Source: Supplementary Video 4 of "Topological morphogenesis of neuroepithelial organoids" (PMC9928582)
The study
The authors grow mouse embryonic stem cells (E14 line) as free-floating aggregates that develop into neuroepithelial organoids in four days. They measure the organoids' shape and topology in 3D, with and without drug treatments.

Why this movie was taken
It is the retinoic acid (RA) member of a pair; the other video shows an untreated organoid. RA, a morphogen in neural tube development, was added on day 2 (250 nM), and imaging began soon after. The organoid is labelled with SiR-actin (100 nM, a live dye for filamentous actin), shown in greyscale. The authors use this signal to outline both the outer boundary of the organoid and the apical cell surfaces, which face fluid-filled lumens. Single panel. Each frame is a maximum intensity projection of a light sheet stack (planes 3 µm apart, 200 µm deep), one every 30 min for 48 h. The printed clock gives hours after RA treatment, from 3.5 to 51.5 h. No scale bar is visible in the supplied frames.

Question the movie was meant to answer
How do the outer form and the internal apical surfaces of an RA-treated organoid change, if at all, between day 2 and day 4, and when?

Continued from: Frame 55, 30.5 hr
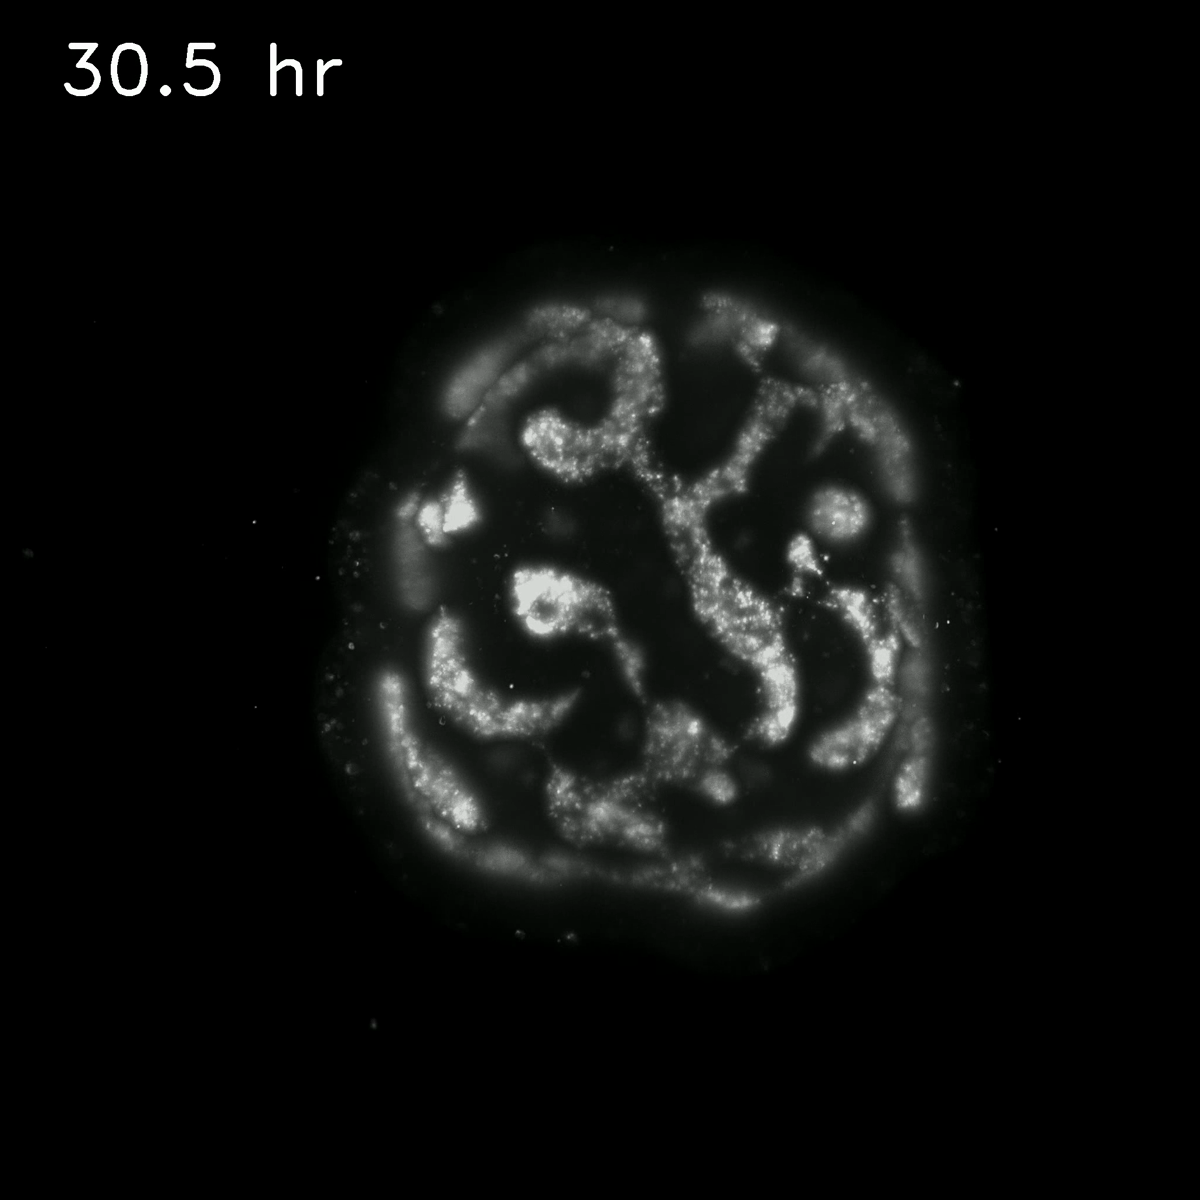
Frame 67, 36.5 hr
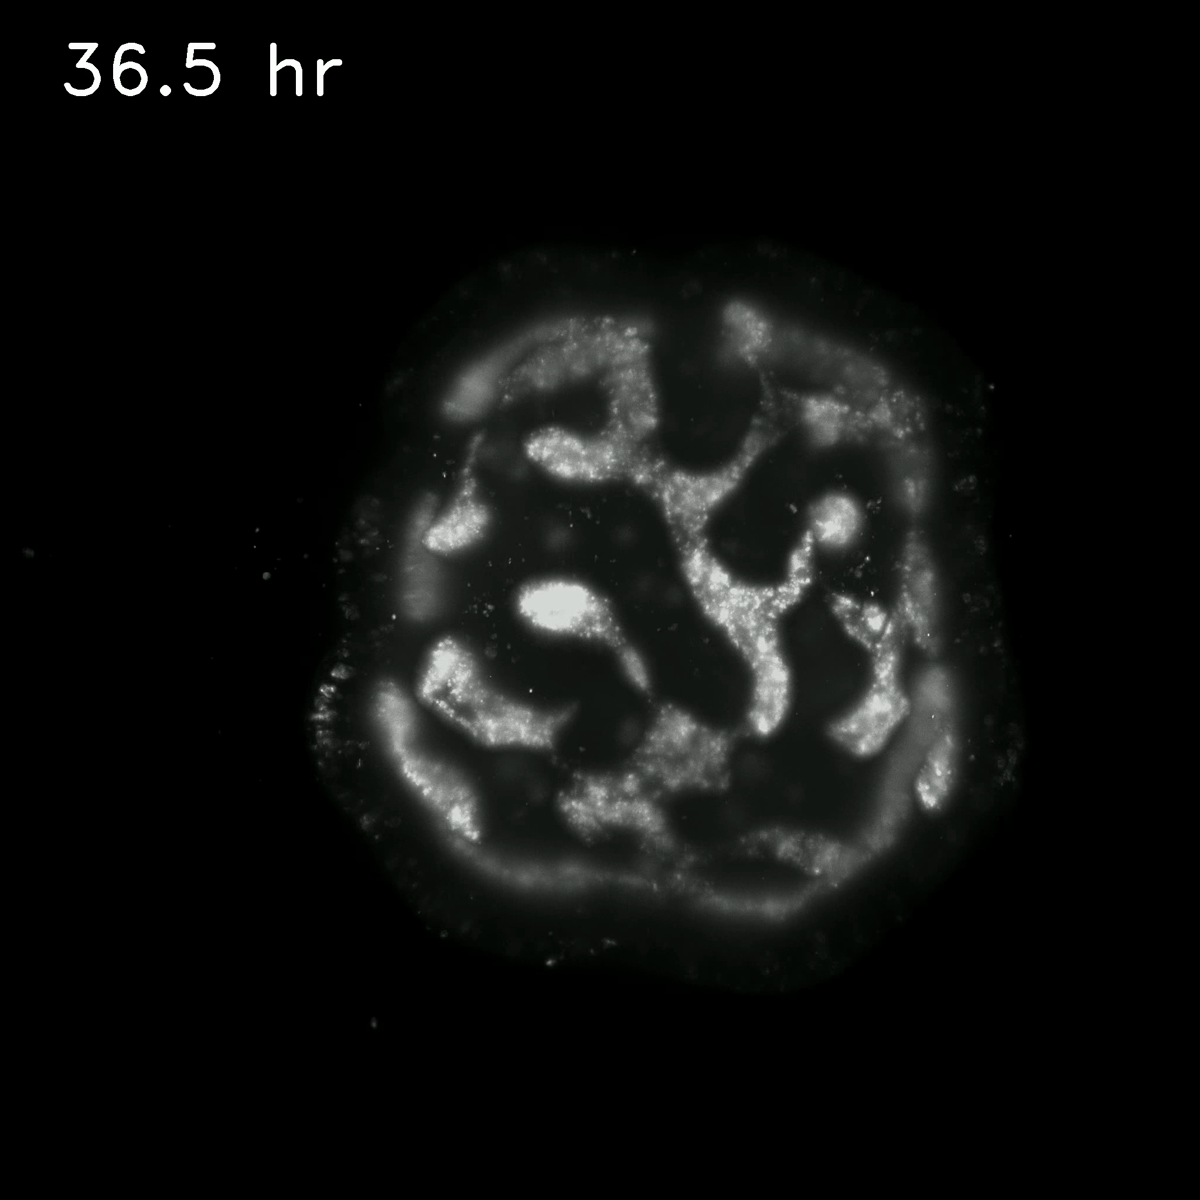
The apical network is now exchanging connections as well as adding them. The small focus that was beaded toward the flank tract opens into a little loop by about 32.5 h, while the central tract bulges toward it. They touch by 34 to 34.5 h, and by 36.5 h the focus has become a side arm reaching the long-isolated rounded focus. Its beaded link to the flank tract is lost, so neighbouring cells have probably redirected their apical contacts.

Elsewhere, the paired foci near the surface fuse and meet a thin streak from the hooked tract's peripheral band: beads bridge them by about 32.5 h and strengthen to 34.5 h, but the tail has pulled away or dimmed at the band by 36.5 h. The central tract's branch to the opposite periphery thins, perhaps by contraction or pinching. The dark centre in the brightest patch closes by about 33.5 h, which weakens the earlier widening-lumen reading. Tract edges become smoother, consistent with apical tension. The outer boundary now undulates shallowly on both flanks and at the top, where a slight dip lies over a gap between peripheral tracts; each indentation is only 2 to 3% of the organoid's diameter, and there are no distinct buds.

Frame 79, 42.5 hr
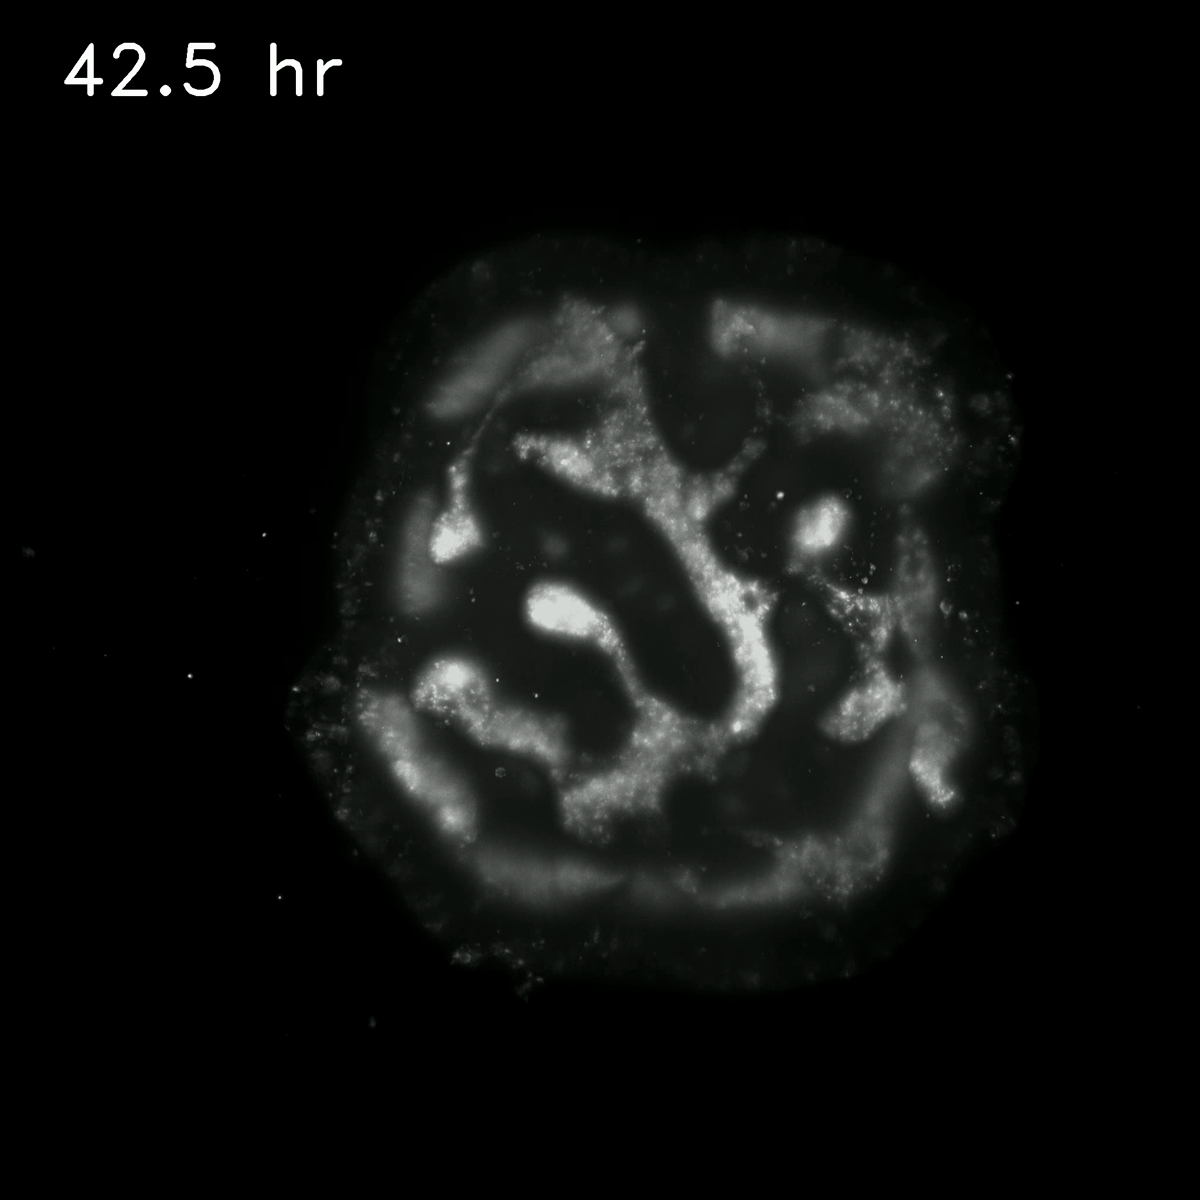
The tissue is pruning some apical links while consolidating others, so its interior becomes more connected as it partly separates from the periphery. The side arm to the rounded focus thins into beads and parts from the central tract by about 39.5 h, so that fusion was short-lived. The focus then compacts, with only tenuous beads toward the flank tract. The central tract's thinning peripheral branch also breaks, leaving a stub, probably because contraction or cell rearrangement closes narrow necks.

Meanwhile, the brightest patch's tail reaches the lower interior patch by about 38.5 h. That patch also meets the central tract and the neighbouring curved tract, forming a continuous path in projection, though not necessarily a continuous lumen. The thin tail near the surface rejoins the hooked tract by about 39.5 h and now persists, without widening, so a lost contact can be remade.

The outer boundary now develops broad lobes: the dip over the peripheral gap persists, and the notch on the flank beside the rounded focus deepens, most clearly from about 41.5 h. Outer form is therefore changing after extensive internal reconnection, but the lobes remain shallow.

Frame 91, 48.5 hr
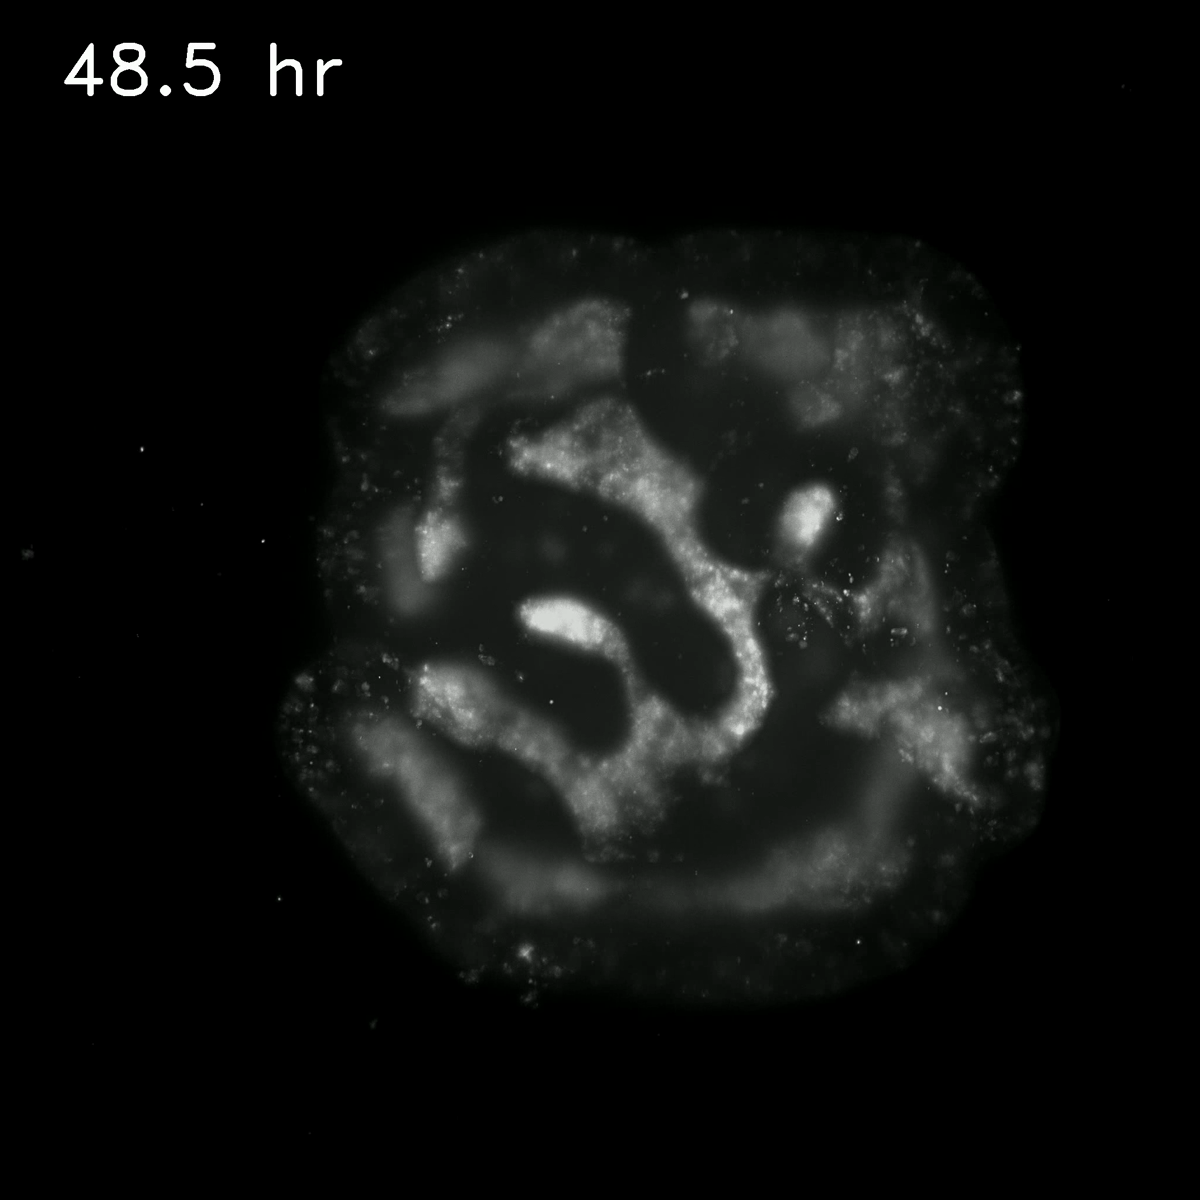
The tissue is dividing its apical network into a smooth interior tract and separate peripheral tracts, while its outer surface folds into lobes. The central tract's link to the hooked tract's peripheral band thins and parts by about 45.5 h. Its free end rounds off and the old stub shrinks away, as expected if apical tension or cell rearrangement closes necks. The connected interior arms persist and even out.

On the flank, the thread between the upper and lower patches strengthens briefly, then breaks by about 45.5 h as the lower patch joins the peripheral band beside it, another exchange of contacts. The rounded focus keeps only a dim haze and scattered beads toward the flank tract. It looks isolated in projection, but the authors' companion 3D reconstruction of this organoid still joins the two, so separation is not certain. The thin tail near the surface does widen after about 44.5 h, so it was slow rather than stalled.

The notches on both flanks deepen gradually, most strongly beside the rounded focus, where the indentation grows from about 4 to 6% of the organoid's diameter; the dip at the top does not deepen. All lie roughly opposite gaps between peripheral tracts. Probably each lobe is epithelium bending around its own apical surface, with basal clefts between; nothing here ties this to RA.

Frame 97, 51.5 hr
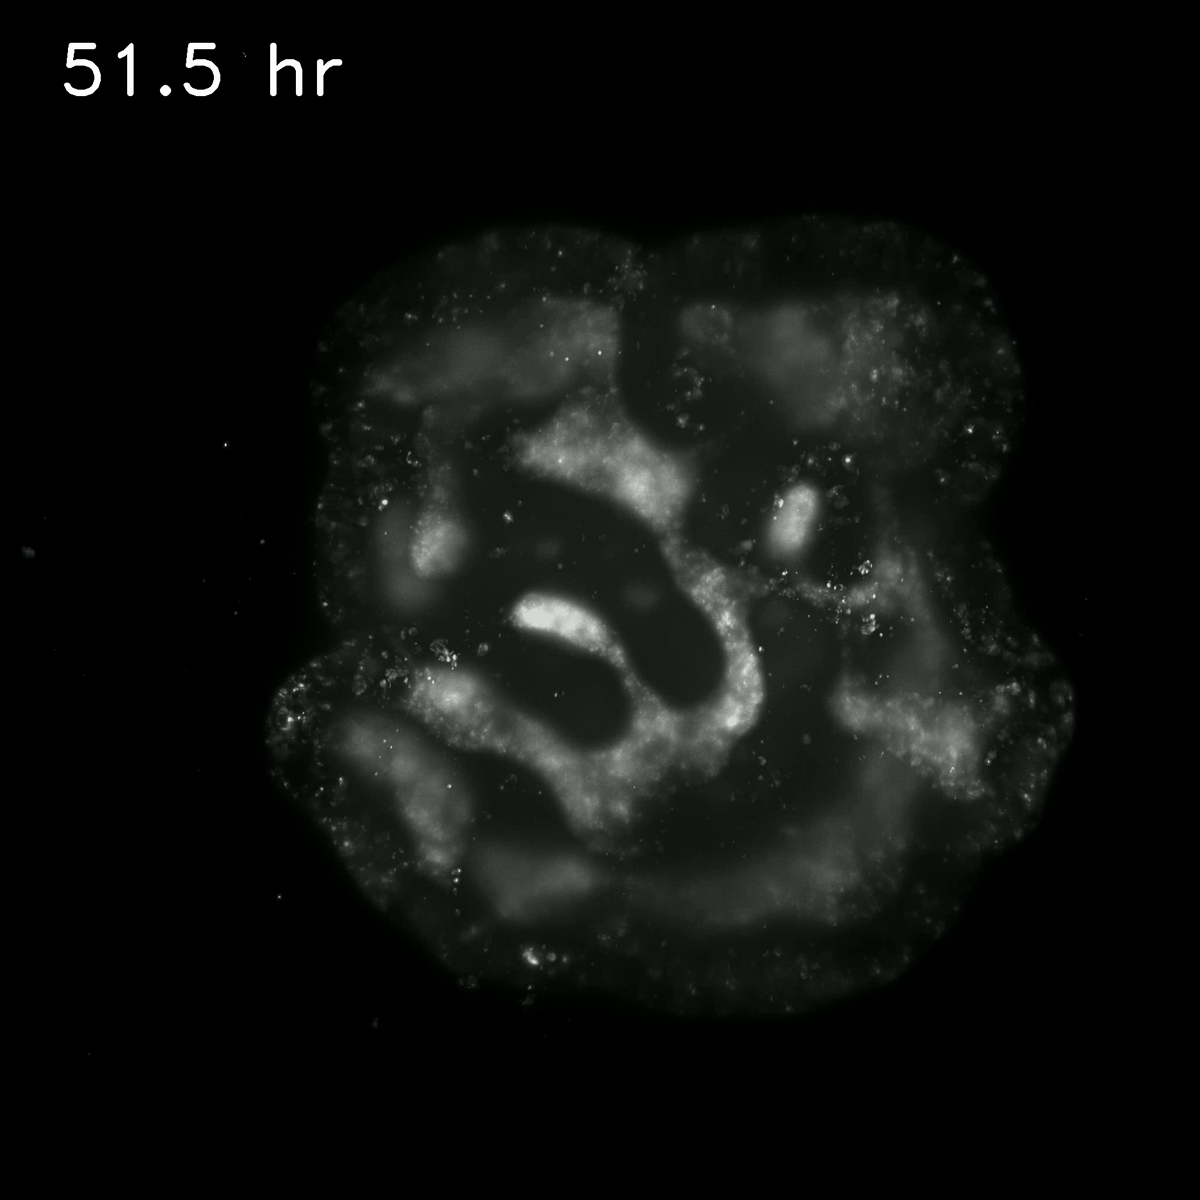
The organoid is now mainly changing its outer form while its interior apical tract keeps its overall arrangement. The clefts at the top and on both flanks deepen and the lobes between them bulge, consistent with growing epithelium folding around separate peripheral apical tracts; the deepest, on the flank beside the rounded focus, now indents the outline by nearly 8% of the organoid's diameter. Fine bright particles accumulate near the flank cleft and around the rounded focus, probably fragments of dying or shed cells, though dye aggregates are possible.

Remodelling has not stopped inside. The central tract narrows and dims at a neck between its broad upper end and curved arm, most clearly by 51 to 51.5 h, but has not visibly parted. Its broad end comes close to the peripheral band above from about 50 h, though overlap could mimic contact. From its side, a faint beaded thread runs toward the flank tract, passing just beneath the rounded focus; the authors' companion 3D reconstruction joins the focus itself to that tract.

Over the whole movie, scattered apical patches thus join and exchange connections well before clear lobing appears, after about 36 h, although one flank is faintly indented from about 27.5 h. In the untreated companion organoid, scattered patches also join, but into a nearly continuous shell inside an outline without deep clefts. With one organoid each, that difference cannot be assigned to RA.

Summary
Neuroepithelial cells build apical surfaces rich in F-actin around lumens; joining or separating these surfaces changes the tissue's topology. At 3.5 h the organoid was compact and round, with some two dozen scattered apical patches. From about 9 to 20 h the patches sharpened, lengthened and met through thin threads, several of which later widened. By 30.5 h the cells had formed long, branched tracts. From about 32 to 45 h they exchanged connections: a central side arm joined the rounded focus, then parted by 39.5 h; a thin tail near the surface met the hooked tract, let go and rejoined; interior patches joined into a continuous tract; and the link to the upper peripheral band broke. Cell rearrangement and apical tension probably drove this, but neither was measured. The organoid enlarged throughout, its projected area at least doubling. One flank was faintly indented from about 27.5 h, the outline undulated shallowly by 36.5 h, formed broad lobes by 42.5 h and had distinct clefts by 51.5 h, while a smooth, curved interior tract persisted beside separate peripheral tracts.

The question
This movie answers the question partly. It clearly shows that both outer form and apical organisation change in this RA-treated organoid, and in what order. Scattered patches (3.5 h) become longer tracts (15 h) and a branched network (30.5 h) while the outline remains fairly round. In the authors' companion 3D reconstruction, seen from one side, about 38 visibly separate apical pieces fall to about 6 by roughly 20 h and 3 or 4 by about 26 to 36 h, before some tracts separate again; overlap makes these counts minimal. Broad lobes are evident by 42.5 h and deepen by 51.5 h, while internal links are still being exchanged. Internal reorganisation therefore starts well before lobing, then overlaps it. The untreated companion organoid also starts with scattered patches that join and enlarges about as much, but its apical surfaces become a nearly continuous shell and its outline stays nearly round until about 42.5 h, then turns angular without deep clefts. Early joining is thus not peculiar to RA; separate tracts and lobing may be. One organoid per condition cannot establish that. The projections cannot show how many lumens exist, whether their fluid connects, or which crossings are overlaps.

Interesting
First, outer clefts form roughly opposite gaps between peripheral apical tracts, most deeply on the flank beside the rounded focus, where the indentation grows from about 2 to 8% of the organoid's diameter between 36.5 and 51.5 h. At the top, the gap is already present by 24.5 h, before the dip is clear, and the dip stays shallow. Apical domains may set where the epithelium folds. I am moderately sure of the alignment, less of causation. Measuring both surfaces in 3D and locally cutting or relaxing apical actomyosin would test it.

Second, some new links persist while others break within hours, and some are remade. Neck width or tension may decide which survive. I am fairly sure of the turnover in projection, unsure of the mechanism: the companion reconstruction joins the rounded focus to the flank tract late on, although the projection shows little there. Junction and membrane reporters, lumen dye injection and mild myosin inhibition could distinguish true fusion from overlap.

Third, the dim zone between peripheral tracts and the outer boundary widens by about a third from 30.5 to 48.5 h, while the organoid's radius grows by about an eighth. Cells may be elongating into a thicker epithelium, or lobes may tilt in projection. The untreated organoid's zone widens at least as much, so this is not specific to RA. I am fairly confident of the widening, tentative about its cause. Sparse membrane labelling and cell height measurements in 3D would decide.

